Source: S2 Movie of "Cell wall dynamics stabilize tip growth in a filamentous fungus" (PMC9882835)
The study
The authors use live subresolution imaging to map cell wall thickness around hyphae of Aspergillus nidulans, image secretory vesicles in the same cells, and study how wall secretion, wall expansion and tip growth are related.

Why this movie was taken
It follows one mature, unperturbed wild-type hypha, related to Fig 4. Grey/white signal is mCherry-RAB11, which labels post-Golgi exocytic vesicles. The coloured circles along the outline are not a stain but a computed map of local wall thickness h (colour bar 0 to 200 nm, blue thin, red thick), from the distance between a plasma membrane label (inner face) and a fluorescent lectin (outer face); precision is about 10 to 20 nm. For these assays hyphae were kept in focus between an agar pad covered with a dialysis membrane and a coverslip. Single panel, confocal mid-plane, 17 frames, clock 0 to 16 min, so about 1 min apart. Scale bar probably 2 µm (value given for Fig 4, not printed here).

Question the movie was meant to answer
How do the vesicle signal at the tip, the wall thickness and tip elongation each behave over time, and do their changes go together?

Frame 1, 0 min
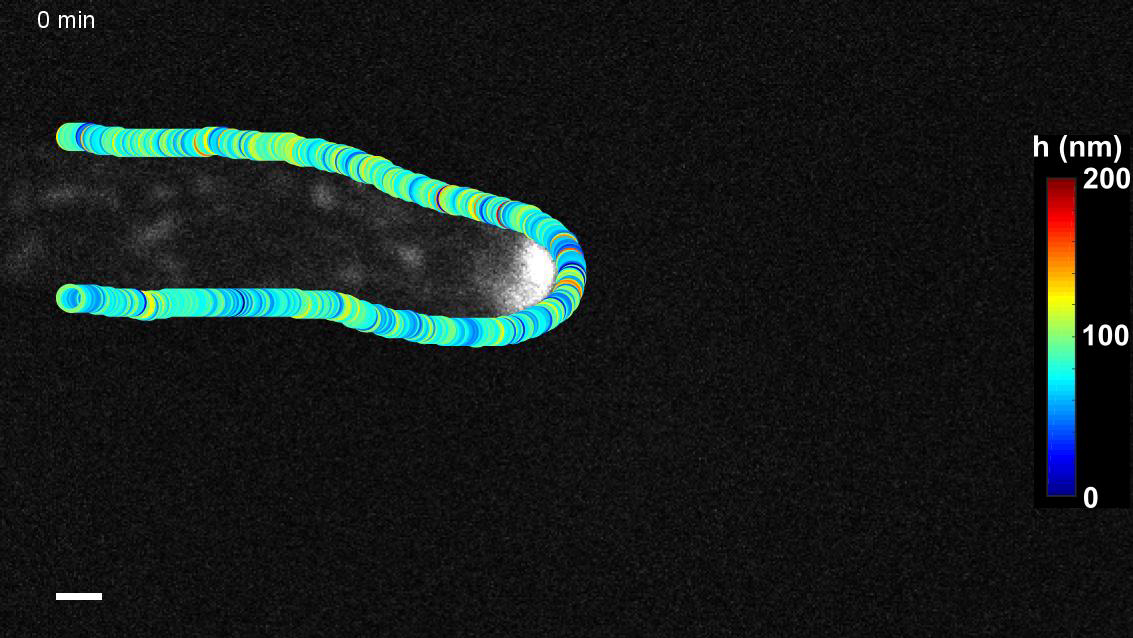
A mature *Aspergillus nidulans* hypha is in a secreting, polarized state: RAB11 vesicles are packed into a dense cap just beneath the apical wall, with a fainter halo behind it and only weak, scattered patches in the shaft. In this fungus, RAB11 vesicles leave the late Golgi and are carried to the apex by kinesin-1 and myosin-5 (PMC5880334). There they fuse, adding membrane and delivering wall-building enzymes such as chitin synthases. Turgor meanwhile stretches the young wall, which thins it as the tip advances, so thickness reflects a balance between supply and expansion. Too little supply would risk bursting; too much would thicken the wall and probably stall growth.

The wall map lies mostly around 60 to 110 nm. The dome is slightly thinner, with a median near 75 nm against about 84 nm in the shaft, and thin readings are interspersed around it. That difference is within the stated precision, and isolated extremes beside normal values are probably measurement scatter, so only changes shared by neighbouring points should be trusted. The cap marks where vesicles accumulate, not how fast they fuse, and one frame cannot show growth. The test is whether cap brightness, apical thickness and tip advance stay steady or fluctuate, and whether they do so together, in an unperturbed cell.

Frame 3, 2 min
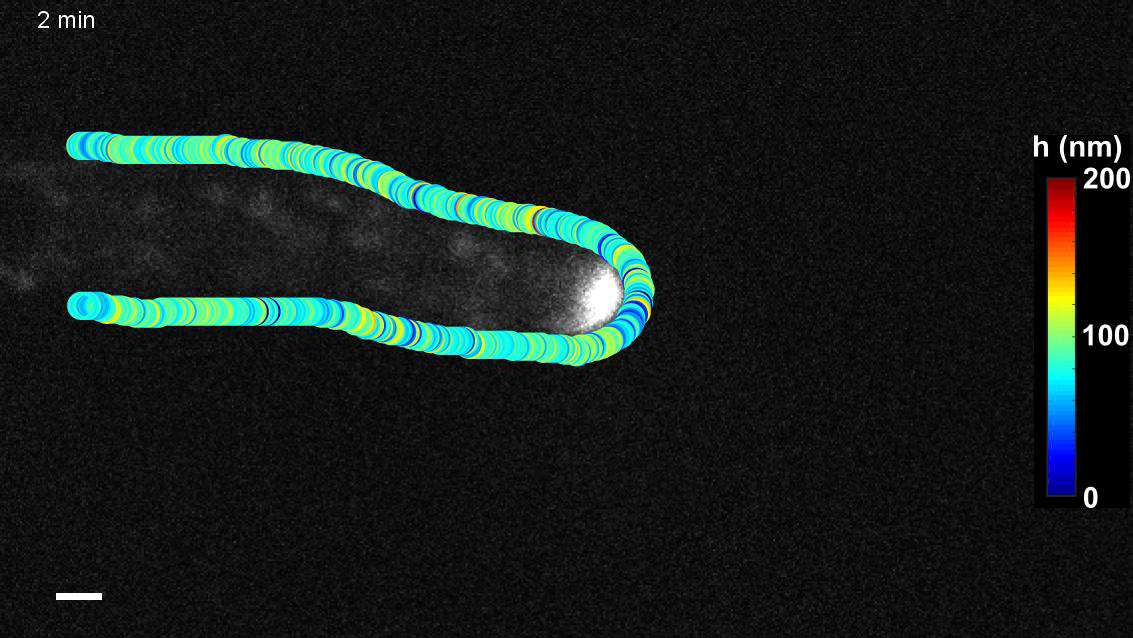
The hypha is elongating actively, which the first frame alone could not show. Its apex advances by about 1.3 scale-bar lengths in two minutes, in two equal steps, while the bends in the older shaft stay fixed apart from a small drift of the whole cell. Wall expansion is therefore confined to the tip. The bar is probably 1 µm here, giving about 0.7 µm per minute and a shaft about 3.5 µm wide; at 2 µm the shaft would be about 7 µm wide, whereas *A. nidulans* hyphae are usually 2 to 3 µm (PMC8092280).

The RAB11 cap travels with the apex and stays dense and pressed against it, its total signal almost unchanged, so vesicle arrival probably keeps pace with consumption by fusion. The cap looks more compact at 1 min, but this may be ordinary fluctuation.

The newly formed flanks already read about 60 to 110 nm, like the older wall, which suggests that new material offsets the thinning caused by stretch. Thin readings group at the apex at 1 min and shift to one side of it by 2 min, when the dome as a whole reads like the shaft, near 85 nm. The apical wall therefore fluctuates locally, but not yet in a sustained way or with any link to the vesicle cap.

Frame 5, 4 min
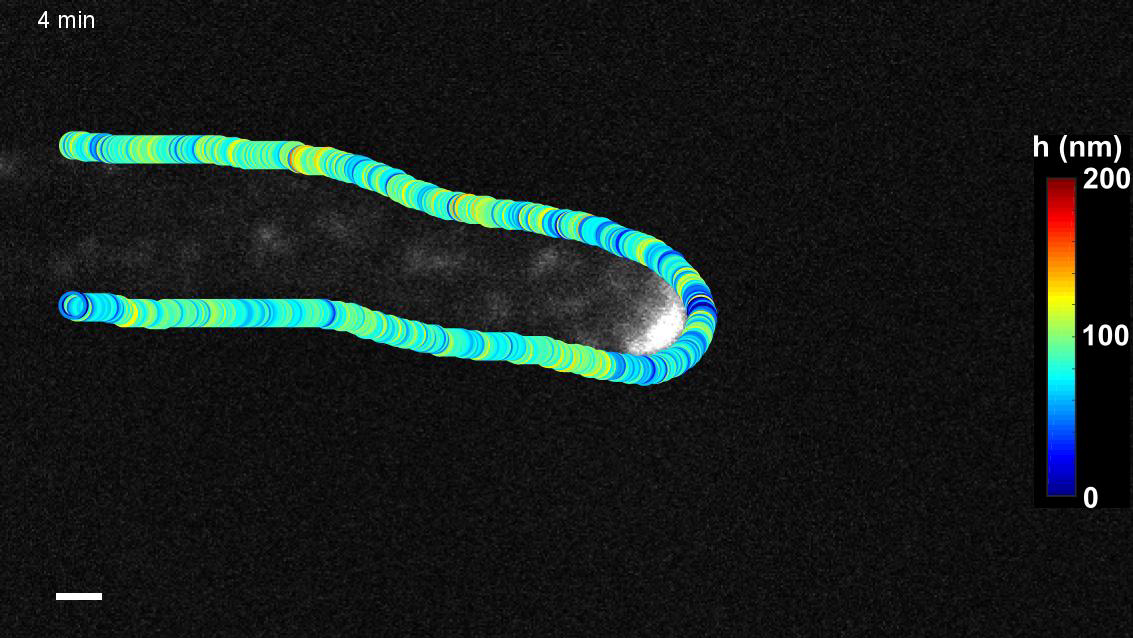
The hypha keeps elongating at an unchanged pace, about 1.3 µm over these two minutes if the bar is 1 µm, so tip growth is steady while its secretory machinery rearranges. The RAB11 cap is compact near the apex at 3 min, then spreads along one flank of the dome by 4 min without losing total signal. Vesicles are probably being delivered or retained more on that side. In this species the vesicle-rich Spitzenkörper moves to one side before the hypha changes direction (PMC11288418). Here the tip axis is already swinging toward the same flank, by about 5 degrees over the two minutes, so the bias could be steering or following the turn.

The wall over the dome reads near normal at 3 min, about 82 nm, so the earlier thin patch did not persist. By 4 min it falls to about 65 nm, at the apex and along the vesicle-rich flank most of all, while the shaft stays near 85 nm. Stretch has probably outpaced wall assembly across the dome. Because neither vesicle signal nor elongation changes to match, a smaller vesicle pool or faster growth cannot explain this thinning.

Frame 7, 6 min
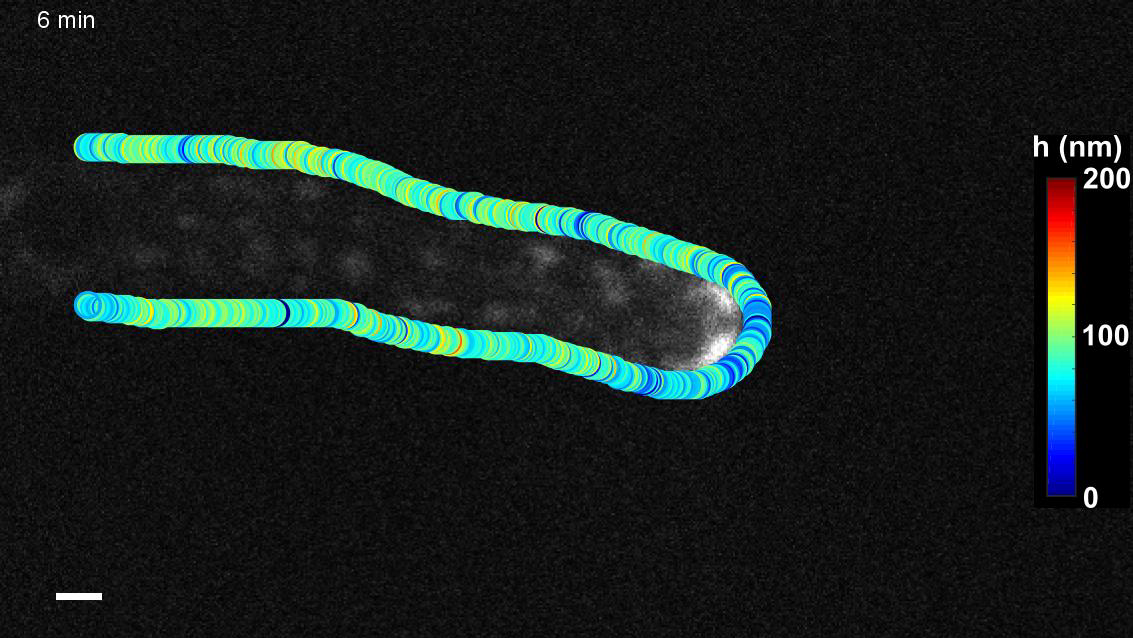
The hypha keeps elongating, about 1.2 µm over these two minutes if the bar is 1 µm, but its apical vesicle pool becomes smaller and splits. The RAB11 cap recentres as a compact mass behind the apex at 5 min, when its total signal is as high as at any earlier time. The tip axis has by then swung a few degrees further toward the flank the cap had occupied, and it stops swinging once the cap recentres, which fits a mild steering effect. By 6 min the cap has lost about a third of its signal and is divided into two patches flanking the apex, with a gap between them. Vesicles there may have fused faster than they arrived, or delivery may have dipped; a shift of the cap out of the mid-plane could look similar.

The apical wall stays thin throughout, as it was at 4 min: about 70 nm over the dome at 5 min, mainly at the apex and one shoulder, then about 65 nm at 6 min, while the shaft stays near 89 nm. The wall therefore thinned about two minutes before the vesicle signal fell, so the smaller cap cannot be what started the thinning, though it may have prolonged it. The second growth step looks slightly shorter, but the difference is close to measurement error.

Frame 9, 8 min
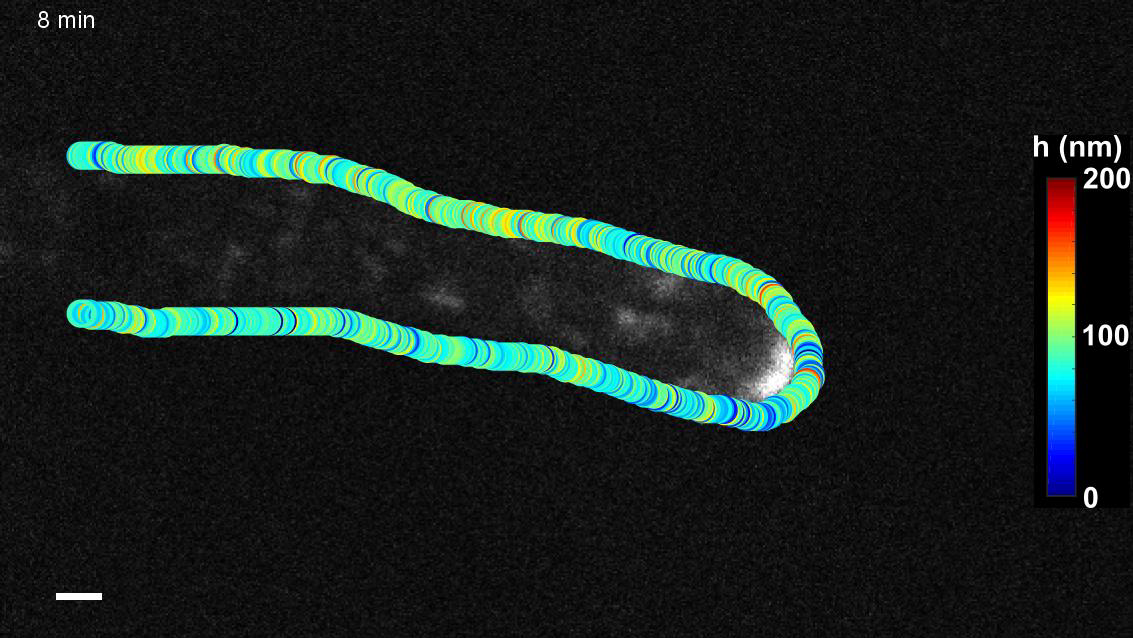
The hypha regathers its remaining apical vesicles on one side and begins to grow toward it. The split RAB11 cap condenses by 7 min into a single cluster on the flank that held the stronger patch at 6 min. By 8 min it is a crescent running from that flank to the apex. The signal is more concentrated, but its total does not recover and stays about a third below the opening level, so the pool has been repositioned rather than rebuilt; vesicles lying against the wall may be partly hidden. The dome skews the same way, its opposite shoulder flattening, and the growth axis starts to turn. Because the bias lasts across consecutive frames and the axis turns after it, steering by off-centre vesicle delivery is plausible, although the cluster could also be following the turn.

The apical wall recovers nevertheless, the dome rising from about 65 to 81 nm at 7 min and 84 nm at 8 min. Thin points persist at the vesicle-rich shoulder, around 63 nm, while the opposite shoulder reads about 85 to 90 nm, as expected if expansion is concentrated on the leading side. Thickness has thus returned while the visible pool is still small, so pool size does not set thickness minute by minute. More of the arriving vesicles may be fusing at once. Elongation continues at about 1.4 µm in two minutes if the bar is 1 µm, without a clear surge.

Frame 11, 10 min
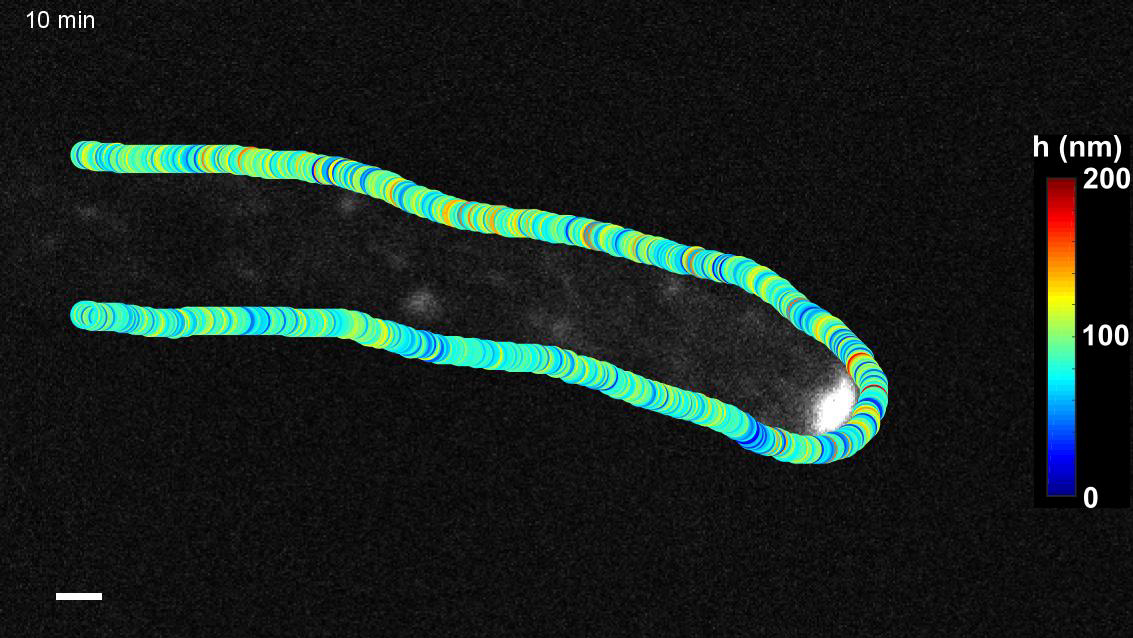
The hypha makes its turn by building a narrower, obliquely directed dome from the side where RAB11 vesicles had gathered, its axis swinging about 10 degrees in two minutes. The cap condenses into a bright, compact cluster at 9 min and enlarges behind the new apex by 10 min, while the opposite shoulder becomes a long slope. Because vesicles were displaced before the new dome bulged out, this strengthens the case that focused delivery helps steer growth, though it does not prove it.

Elongation runs at about 0.7 µm per minute if the bar is 1 µm, no faster than before. The RAB11 signal meanwhile rises by about 40% from 8 min, back to within some 12% of its opening level. The vesicle pool has thus refilled without a matching gain in speed; delivery probably exceeds fusion, and saturated signal hides the true gain.

The dome wall stays near 85 nm, with scattered extremes but no sustained thickening, so the refilled pool does not build a thicker apex than the 8 min frame had. Thin readings appear near the concave bend on the inside of the turn, weak at 9 min and clearer at 10 min, close to the thin shoulder at 8 min. The tip may have left that wall behind before it was fully reinforced.

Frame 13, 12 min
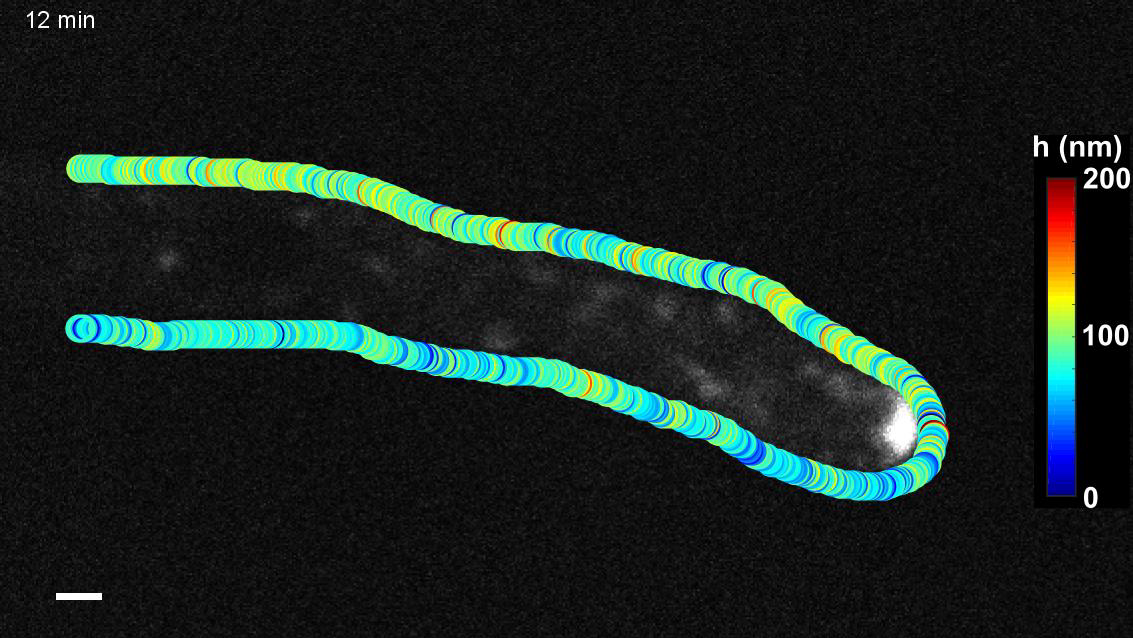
The hypha keeps elongating while its growth axis begins to swing back toward the line of the shaft, by about 4 degrees at 12 min. Its tip advances about 1.4 µm in two minutes if the bar is 1 µm, in similar steps, after allowing for a sideways shift of the whole cell by 12 min. The RAB11 cluster is compact at 11 min, then about a fifth weaker and pressed against the foremost wall at 12 min. It moves away from the inner flank of the turn, toward the outer side, as the axis straightens, which fits steering. More weak patches lie behind it, probably vesicles or Golgi-related carriers.

The dome wall holds near 82 to 84 nm despite the weaker cap. The thin patch at the inner bend stays put while the tip leaves it behind, so it is tied to that stretch of wall, though curvature could bias the reading. The inner flank ahead of it also reads thin, about 70 nm at 12 min, opposite an outer flank near 100 nm. Weaker supply there is possible, but the shaft shows a similar, smaller imbalance, so a small channel offset probably contributes. Speed stays steady despite these changes.

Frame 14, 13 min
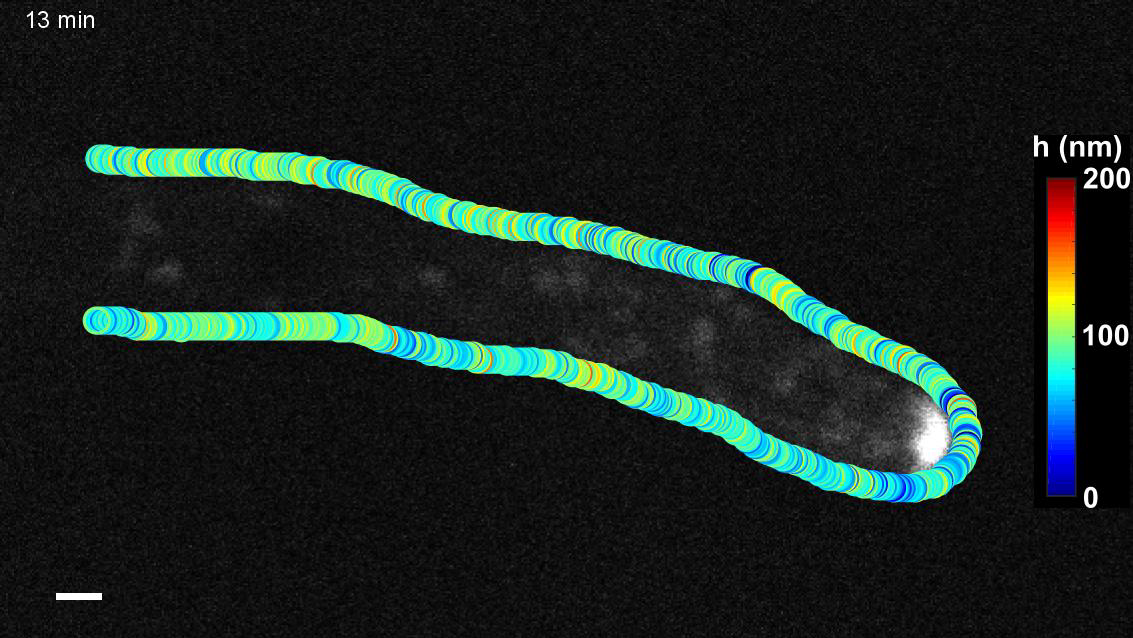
The hypha keeps extending steadily, its tip advancing about 0.6 µm in this minute if the bar is 1 µm, once the cell's sideways shift back is allowed for. The RAB11 cap brightens again, by about 15%, and spreads slightly wider along the apical wall, with a diffuse halo behind it, so vesicle supply shows no sign of falling.

The wall nevertheless reads thin in short groups on both shoulders and near the apex, interspersed with normal values. The apex falls from about 83 to 71 nm, though the dome as a whole changes little. Local stretch may briefly outpace assembly, but thinner readings beside a growing vesicle pool argue against a simple minute-by-minute link between cap size and thickness.

The thin patch at the inner bend now reads about 80 nm, and the difference between the shaft's two flanks has largely evened out. Mature wall far from the cap is unlikely to thicken that fast, so much of the imbalance a minute ago was probably channel offset or focus rather than a lasting wall defect.

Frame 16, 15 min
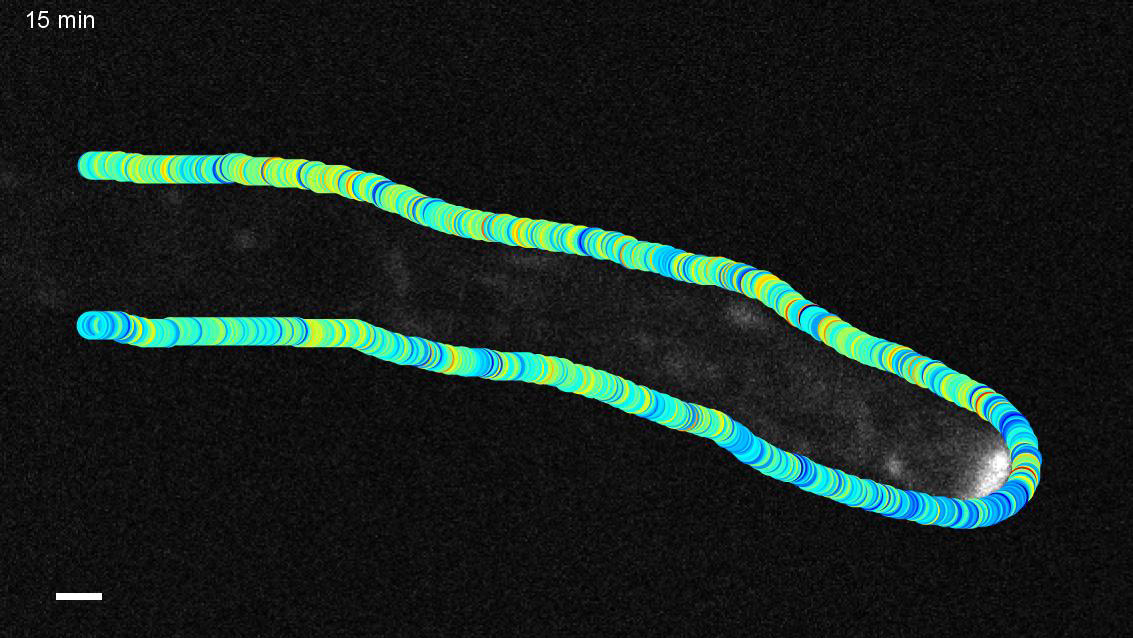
The hypha keeps elongating at about 0.7 µm per minute if the bar is 1 µm, while its apical vesicle pool shrinks. The RAB11 cap is compact and bright at 14 min. By 15 min it is dimmer, down by about a quarter in total since 13 min, a crescent along the apex and one flank with a small separate cluster behind it. Fusion has probably outpaced delivery, though a slight focal shift could also dim the cap.

The wall in front of the compact cap has unusually thick readings at 14 min, some between 140 and 200 nm. By 15 min that patch is mostly gone, and the whole dome has thinned from about 80 to 62 nm, including both shoulders, while the older shaft stays near 90 nm. A pulse of wall delivery, then stretch with less supply, would fit. The thick patch is brief and mixed with thin values, however, so it could be a measurement failure; the dome-wide thinning is the firmer signal. Here the cap and wall fall in the same minute, unlike the earlier episode, when the wall was thin from 4 min and the cap dimmed only at 6 min. Speed again shows no matching slowdown.

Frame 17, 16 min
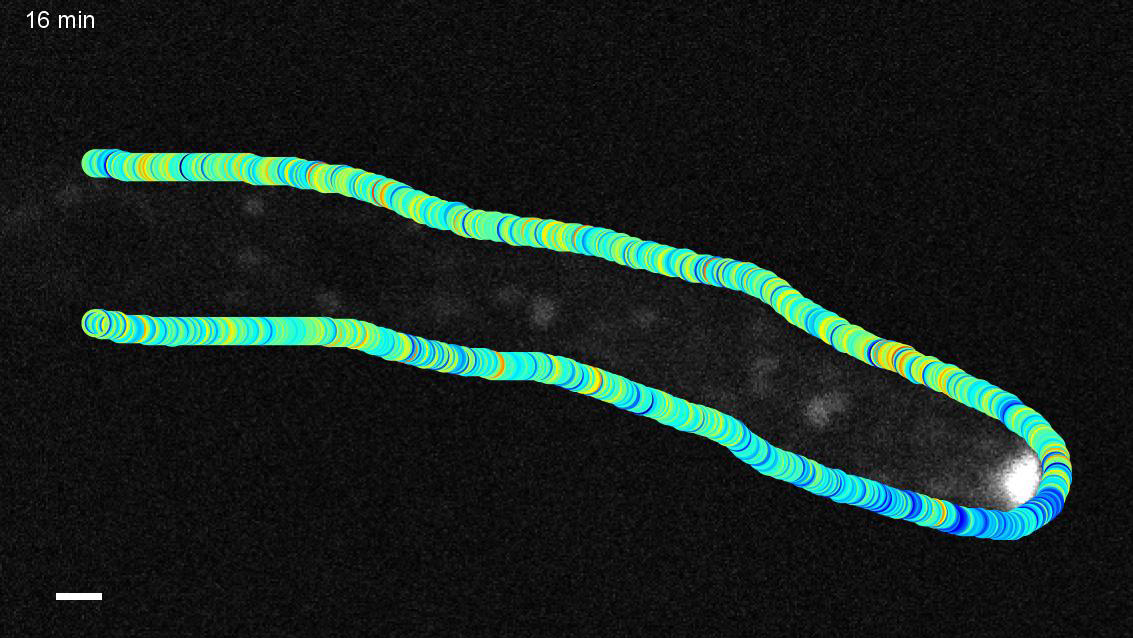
The hypha partly refills its apical vesicle pool within a minute: the dim RAB11 crescent becomes a compact, bright cluster pressed against the apex, and brighter patches, probably Golgi or carriers, appear behind it. The cap's total signal rises by about a fifth but stays about a fifth below its opening level. Delivery has probably overtaken fusion again, although a return to focus could contribute. The tip advances about 0.6 µm if the bar is 1 µm.

The wall also recovers only in part, the dome rising from about 62 to 69 nm. The shoulder away from the cluster returns to about 89 nm, while the vesicle-side shoulder and flank stay near 62 nm. Expansion may be concentrated there, or wall building may lag behind vesicle arrival; a small channel offset could exaggerate the asymmetry, but the shaft's two sides differ by only about 10 nm.

Over 16 min, this unperturbed cell holds elongation nearly steady while its vesicle pool and apical wall fluctuate. The wall thinned at 4 to 6 min and at 15 to 16 min; the cap was weak from 6 to 8 min and weakest again at 15 min. Only the second episode coincided, and in the first the wall thinned before the cap dimmed and recovered before it did, so minute-scale coupling is weak. Growth probably tolerates brief mismatches between supply and stretch, which appear as swings in wall thickness.

